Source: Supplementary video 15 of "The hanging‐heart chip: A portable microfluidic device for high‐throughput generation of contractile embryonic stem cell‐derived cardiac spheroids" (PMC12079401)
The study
The authors grow mouse embryonic stem cells (D3 line) as hanging droplets in a pump-free chip with 50 through-holes, let the aggregates differentiate towards cardiac spheroids, and test their responses to drugs.

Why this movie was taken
It is the untreated "before" recording for the group that would then receive 1 µM isoproterenol for 10 min; no drug is present yet. For this test, spheroids were seeded at 3 × 10⁴ cells/mL and cultured for 12 days. It is a single view of one spheroid in one chip hole, in transmitted light, with no fluorescent marker. The paper gives a camera rate of 25 frames per second for such recordings; the file has 251 frames, with no printed clock. No scale bar; the through-holes are designed to be 2 mm in diameter.

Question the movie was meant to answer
Before any drug, does the spheroid contract, and if so where, how often and how regularly?

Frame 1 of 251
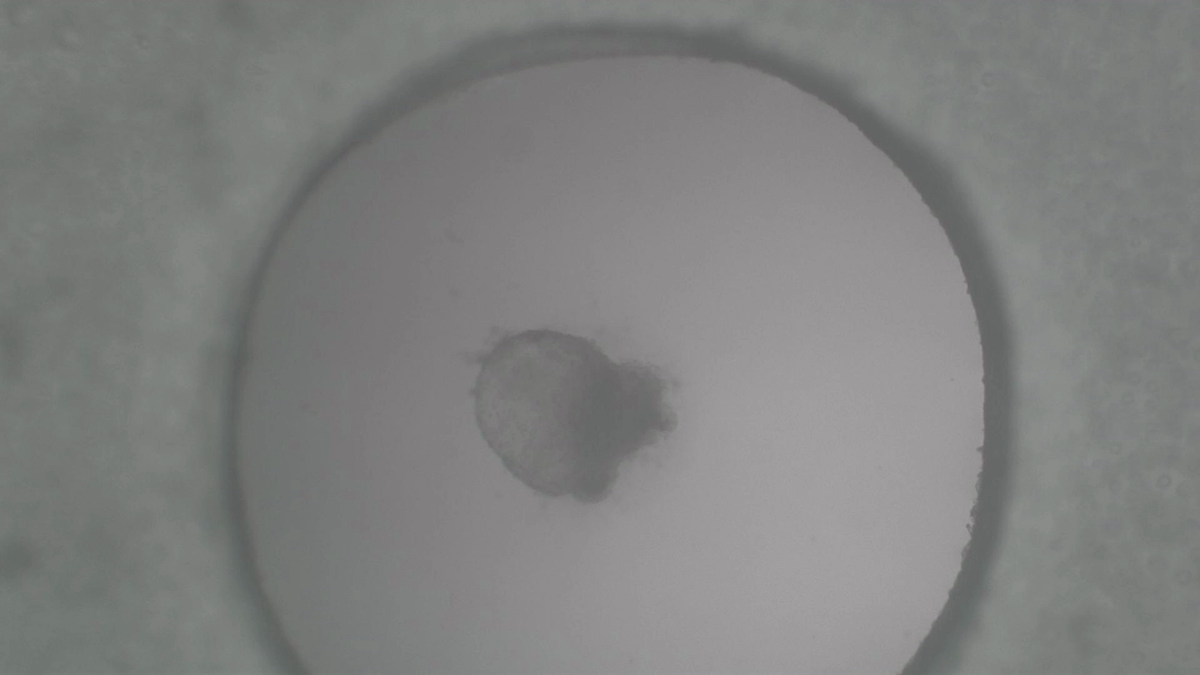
The spheroid is an embryoid body grown from mouse embryonic stem cells, which at day 12 should be a mixed tissue with only some of its cells cardiac. In such cultures generally, immature cardiomyocytes pace themselves: pacemaker currents and rhythmic calcium release from the sarcoplasmic reticulum bring the membrane to threshold, calcium entry triggers further release, and the myofilaments shorten. Gap junctions carry the impulse between cells, so a connected patch beats together and tugs on its non-contractile neighbours. Isoproterenol, given later, would act through β-adrenergic receptors and cAMP to quicken and strengthen that cycle; this recording sets the untreated rhythm against which to judge it.

The aggregate has organised into two unlike regions. One is a rounded, translucent lobe with a sharp rim, probably a fluid-filled cyst walled by epithelium, as embryoid bodies often form. The other is a dense, light-blocking mass with a ragged edge of loosely attached or shed cells. Taking the hole as 2 mm wide, the whole body spans roughly 0.5 mm. Opacity reflects thickness and packing, not cell identity, so the dense mass is only a candidate site for the beating muscle. One frame cannot show whether the tissue is contracted, relaxed or quiescent.

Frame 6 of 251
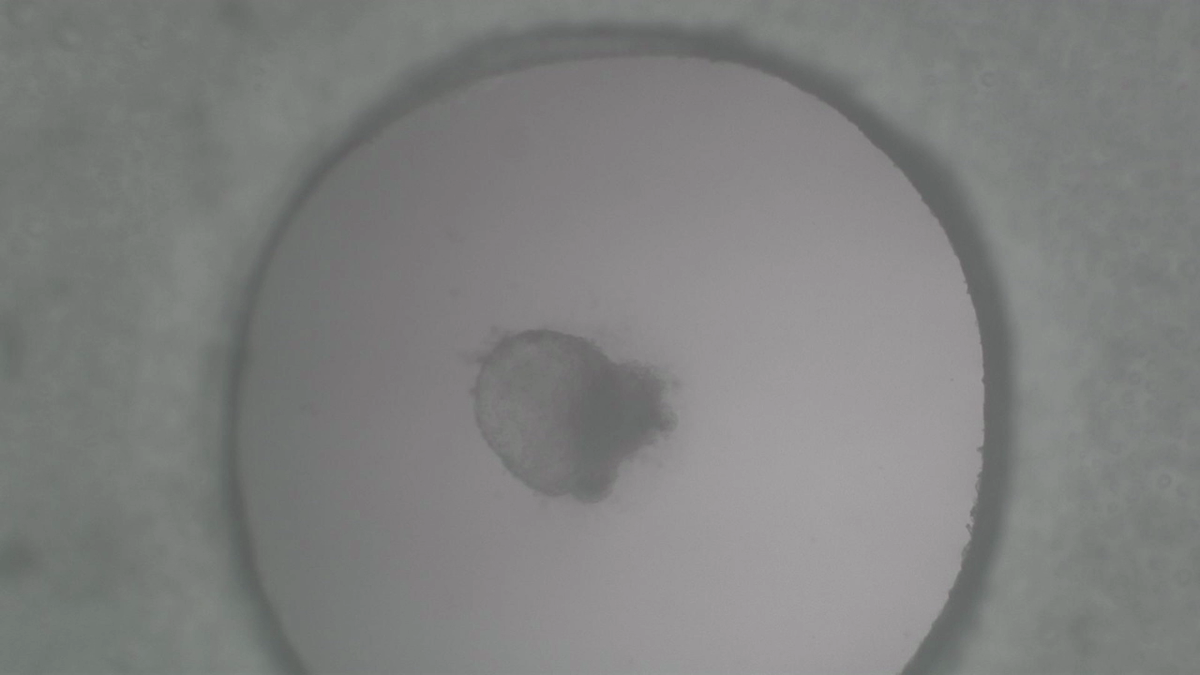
The spheroid beats once in this first 0.2 s at 25 frames per second. Muscle in one shoulder of the dense mass, beside the notch where it meets the cyst-like lobe, shortens: the shoulder's edge moves inward by about 3 µm, is furthest in around frame 4, and by frame 6 is more than halfway back out. The lobe's wall hardly moves.

The speed fits a cardiac twitch. Calcium entering the cells and released from the sarcoplasmic reticulum probably switches on the myofilaments within about 0.1 s, and its removal by the reticular pump and sodium-calcium exchange then lets the tissue's elasticity restore the edge. The excursion is under 1% of the spheroid's width, so the beat is easily missed by eye. Its confinement to one shoulder suggests a small, coupled patch of cardiomyocytes, although muscle deeper in the opaque mass could also shorten without showing at an edge.

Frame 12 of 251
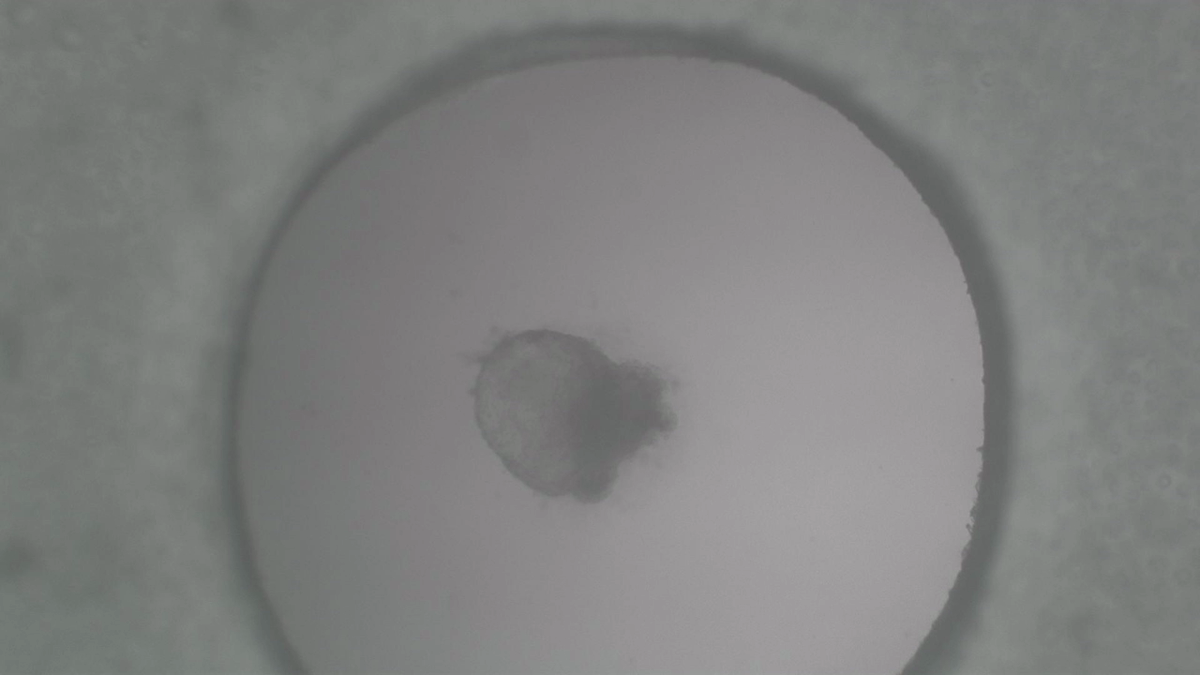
The beating shoulder is now in diastole. It finishes relaxing by about frame 9 and then keeps its outer position to frame 12, so no contraction begins in these 0.24 s; the cyst-like lobe is also still.

This pause follows directly on the first twitch, so it is rest between beats in working muscle and not quiescence. The edge returns to a steady position, which argues that relaxation is complete: calcium has probably fallen low enough for the cross-bridges to detach. In such cells generally, pacemaker current, calcium released from the reticulum and inward current through the sodium-calcium exchanger now carry the membrane back toward threshold. In mouse stem-cell-derived cardiomyocytes, blocking the L-type calcium channel or the exchanger stops beating, while blocking the pacemaker current only slows it (PMC6042741). The outline reports movement only, so which of these sets the pause here cannot be seen. One beat gives no rate yet.

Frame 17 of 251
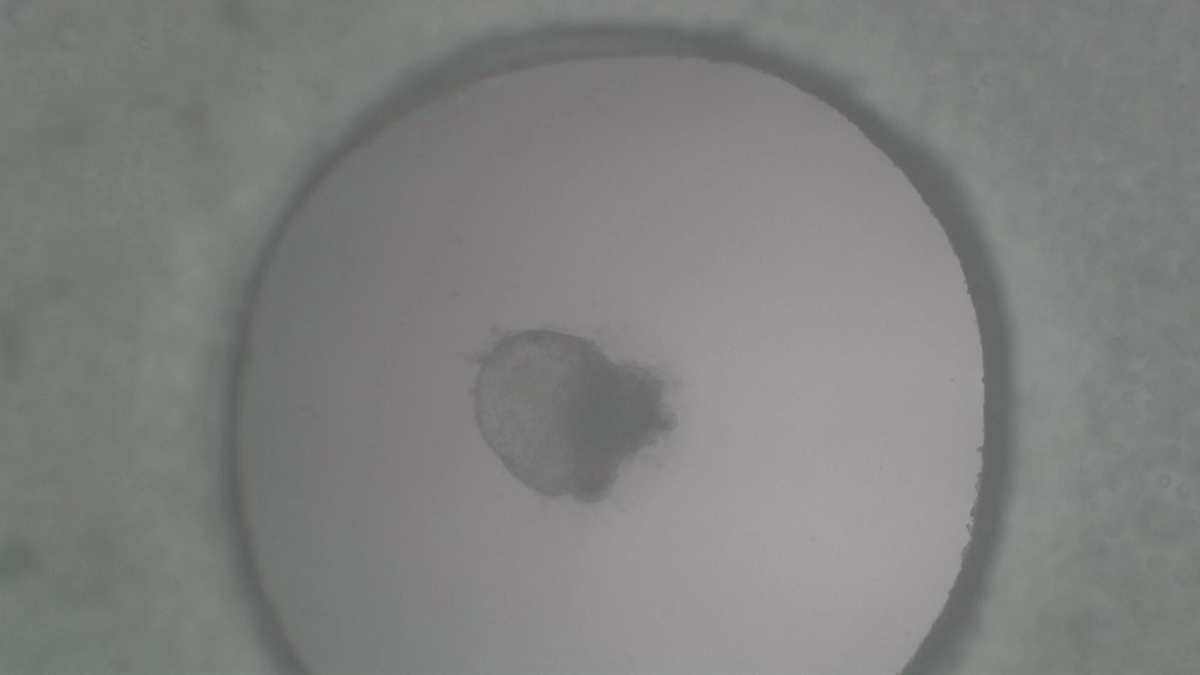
The spheroid contracts a second time: the same shoulder of the dense mass is drawn in again from about frame 13, is furthest in around frame 16, and by frame 17 has just begun to relax. The edge moves about 3 µm, as in the first beat, and toward the same point inside the mass.

The second onset comes 0.46 s after the first, so the first interval corresponds to about 130 beats per minute. The repeat of site and direction suggests that one patch is being driven as a unit, with its cells probably linked by gap junctions. The cyst-like lobe keeps its outline almost unchanged. If it is a fluid-filled sac with a compliant wall, it should yield to a strong pull at its base, so either little force reaches it or its wall takes up the strain within its thickness. One interval does not show whether the rhythm is regular.

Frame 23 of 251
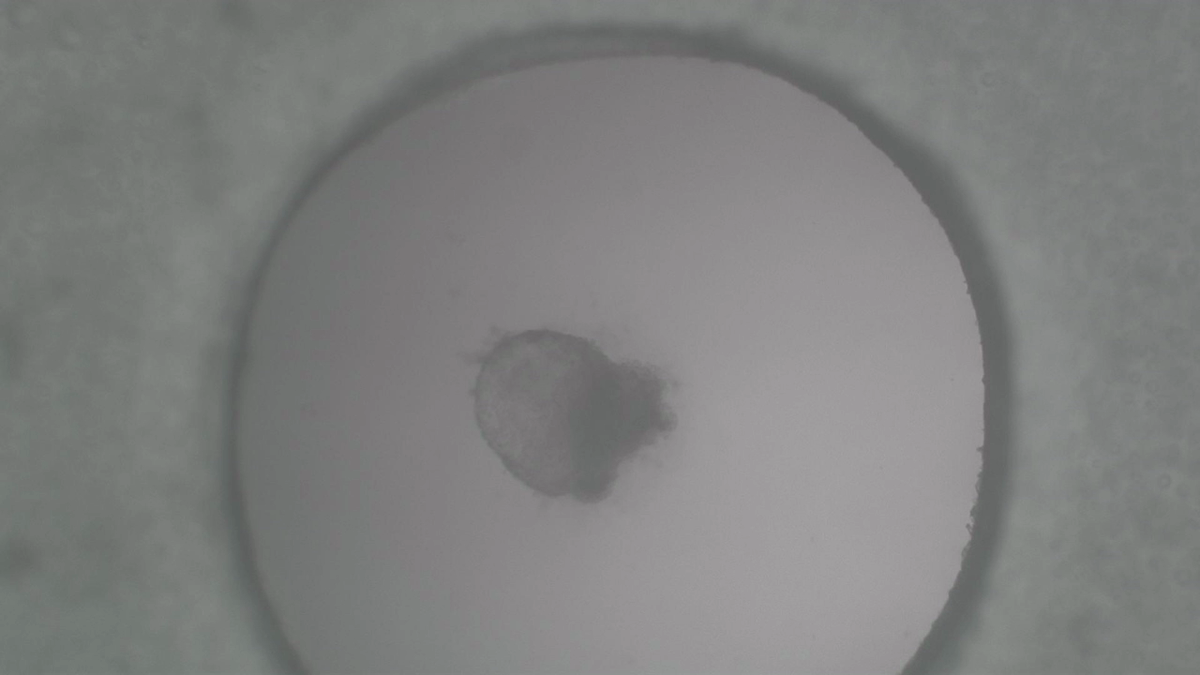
The beating shoulder relaxes and rests again. It recoils from its second contraction within the first few frames and holds its outer position through frame 23, where the cycle is back in diastole.

The tissue springs back promptly to nearly its earlier resting position, so the contraction leaves no contracture behind. Calcium clearance therefore probably keeps up with the pace, with the reticulum refilling in time for the next release. The half-second cycle divides into about 0.1 s of shortening, 0.2 s of relaxation and a short rest, so this muscle spends much of its time moving. Only the shoulder makes a large movement; a whole spheroid hanging free in a drop could rock when one side pulls, but it stays nearly in place. The active patch is probably small compared with the passive mass it is attached to.

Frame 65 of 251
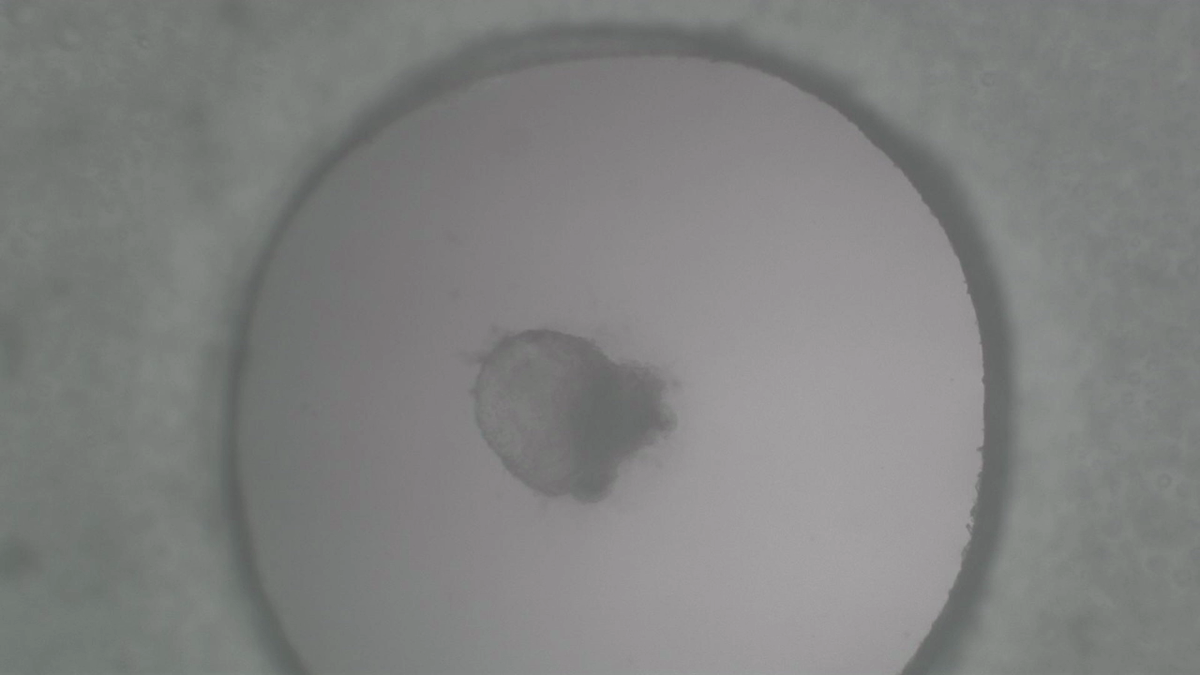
The spheroid keeps up a steady rhythm, with four more contractions of the same shoulder in these 1.68 s; at frame 65 the tissue is partly relaxed after the last of them. Successive onsets are 0.46-0.48 s apart, close to the first interval, and each beat again draws the edge in by about 3 µm.

The near-equal intervals show that one pacemaking source probably dominates and captures the whole patch each cycle; competing sources would be more likely to give uneven or double beats. Near-equal displacement suggests that calcium release also recovers between beats, with no alternation of strong and weak. The rest of the spheroid responds weakly. Across the dense mass from the shoulder, the opposite flank bulges outward by about 1 µm as the shoulder pulls in, as would happen if nearly incompressible tissue were squeezed aside, or if the mass turned slightly. The slow brightness drift over cell-free medium is illumination and has a different period from the beat.

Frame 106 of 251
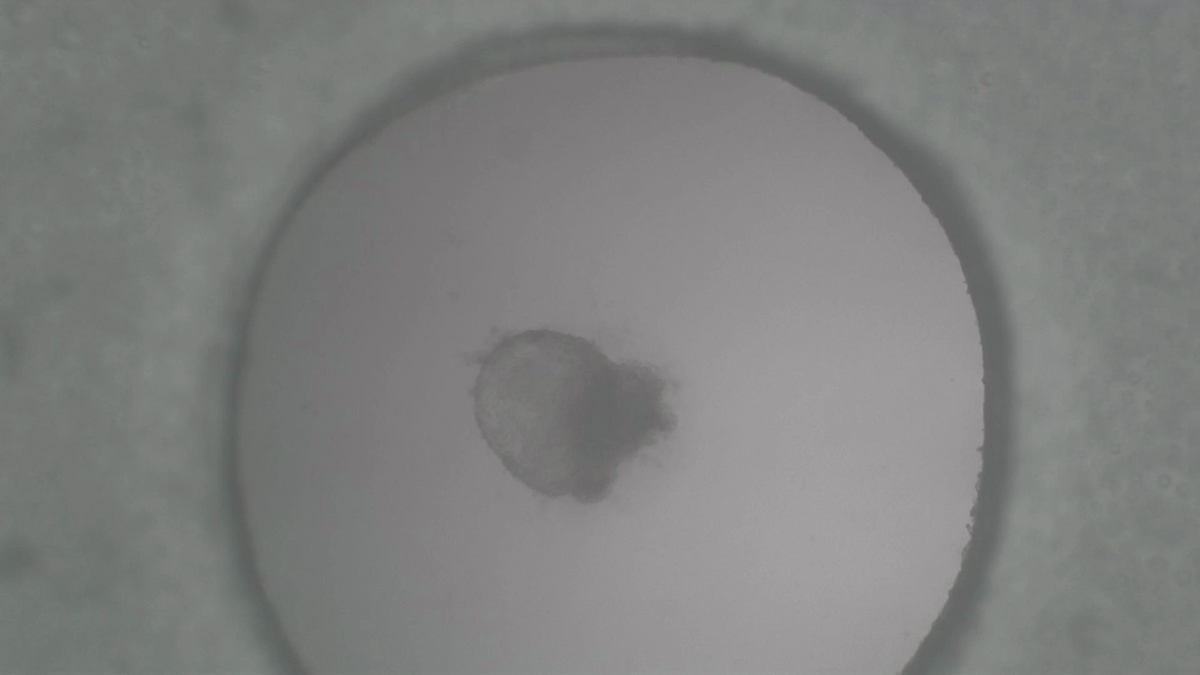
The same muscle patch contracts three more times in these 1.64 s and is fully relaxed at frame 106. The intervals remain 0.46-0.48 s, so the pacemaker holds about 127 beats per minute with no pause, skipped beat or extra beat.

A loose cluster just beyond the tip of the dense mass adds a second sign of the beat: it swings outward by about 1.5 µm while the shoulder moves in, then returns. It may hang from the tissue by a short link and pivot, or be pushed by fluid moved at each contraction. Either way, force from the patch reaches its surroundings but fades within a short distance, as the lobe's far wall hardly responds. For the coming isoproterenol test, this matters because a clear rate and site now exist as the baseline: cAMP would be expected to shorten the interval by quickening pacemaker current and calcium cycling, and perhaps to deepen and shorten each twitch.

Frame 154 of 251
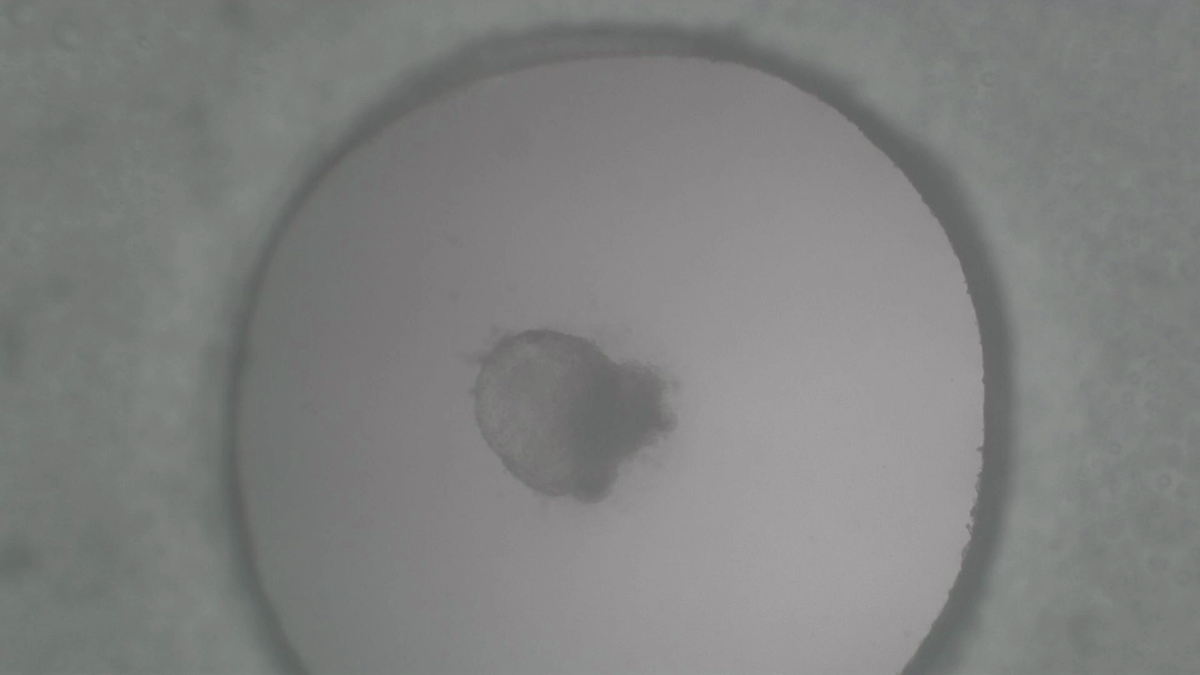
The patch beats four more times in these 1.92 s, with onsets 0.45-0.48 s apart, and rests at frame 154, just before another beat is due. Each contraction again pulls the shoulder inward by about 3 µm.

The rhythm therefore neither speeds nor slows, and the mechanical response neither builds up nor fades. This pace is brisk for such cells: isolated mouse stem-cell-derived cardiomyocytes beat at about 1.7 per second in one study (PMC6042741) and at 43 per minute in another (PMC4575154), so the rate depends strongly on preparation, temperature and maturity. A fast intrinsic pacemaker could explain it, but the frames cannot separate pacemaker current from calcium-driven pacing. The cyst-like lobe keeps its outline to within about half a micrometre, so it shows no contraction of its own that could be told apart from tugging by the dense mass.

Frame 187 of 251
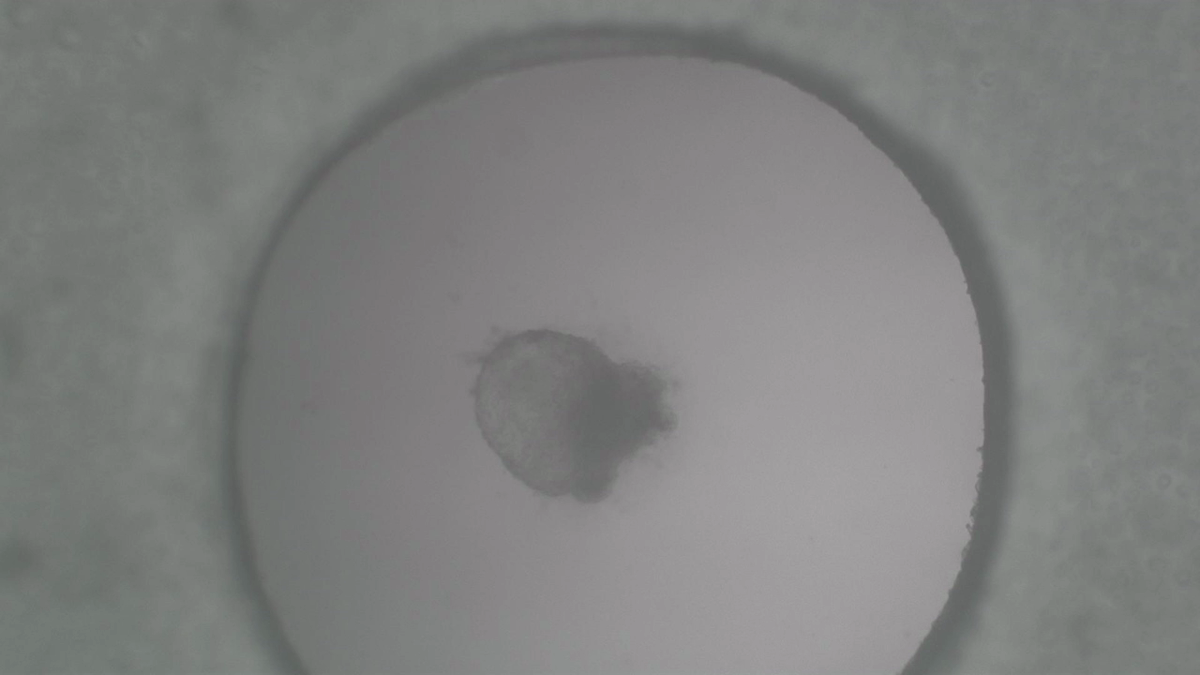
The patch contracts three more times in 1.32 s and is relaxed at frame 187. The onsets are 0.46-0.49 s apart, so the cycle varies by little more than one frame, and the moving shoulder is still the one beside the notch.

The constancy of the site suggests that excitation reaches the same connected muscle each time. With about 0.1 s of shortening and frames every 0.04 s, a wave crossing a patch roughly 0.1 mm wide would probably be over within one or two frames, so conduction cannot be measured here and neither can the place where each impulse starts. The steady resting position between beats shows that relaxation stays complete at this rate. Muscle elsewhere in the opaque mass may contract in step without moving an edge, so the visible patch is a minimum estimate of the cardiac tissue.

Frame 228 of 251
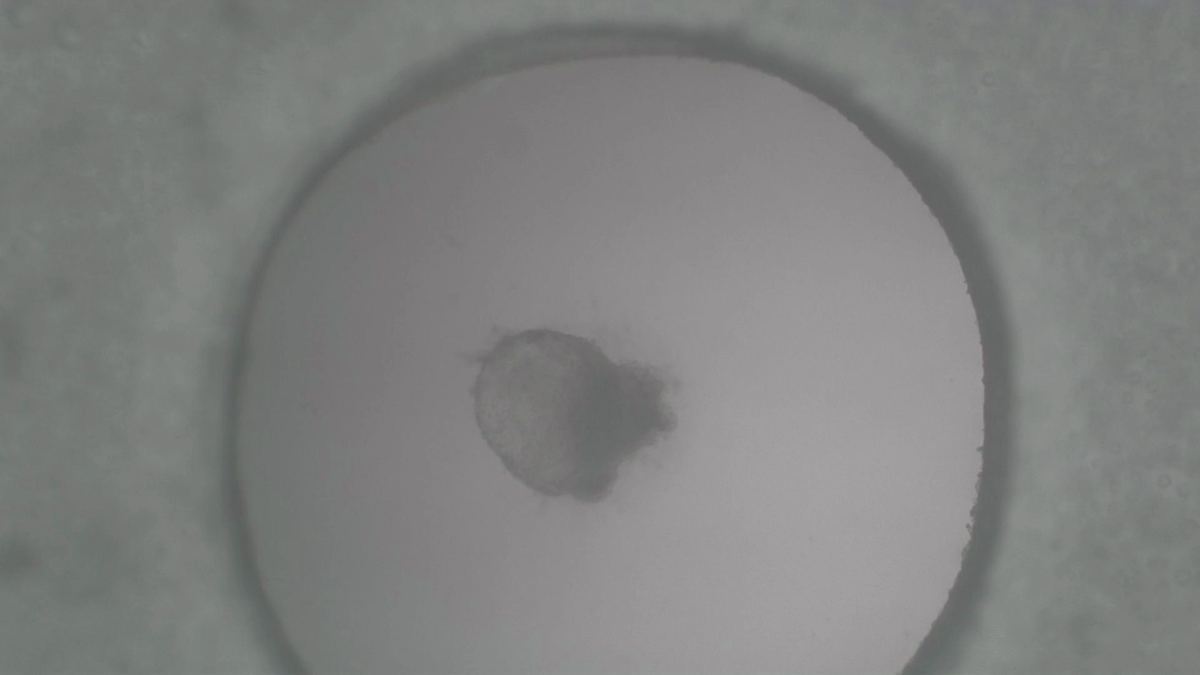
The patch contracts four more times in 1.64 s. At frame 228 the spheroid is in systole, just past the peak of the fourth, with the shoulder still drawn inward; its intervals remain 0.46-0.48 s.

The loose fringe helps to show how force travels. Most of these cells keep their places between beats, while a small particle free in the medium has drifted more than 10 µm since the start. The fringe is therefore probably tethered to the tissue, by cell contacts or matrix, and those cells nearest the contracting shoulder and the flank opposite are carried a micrometre or so with each beat. The rest of the spheroid acts mainly as a passive load. After about 9 s, beating is regular, with no sign of a pause or early beat.

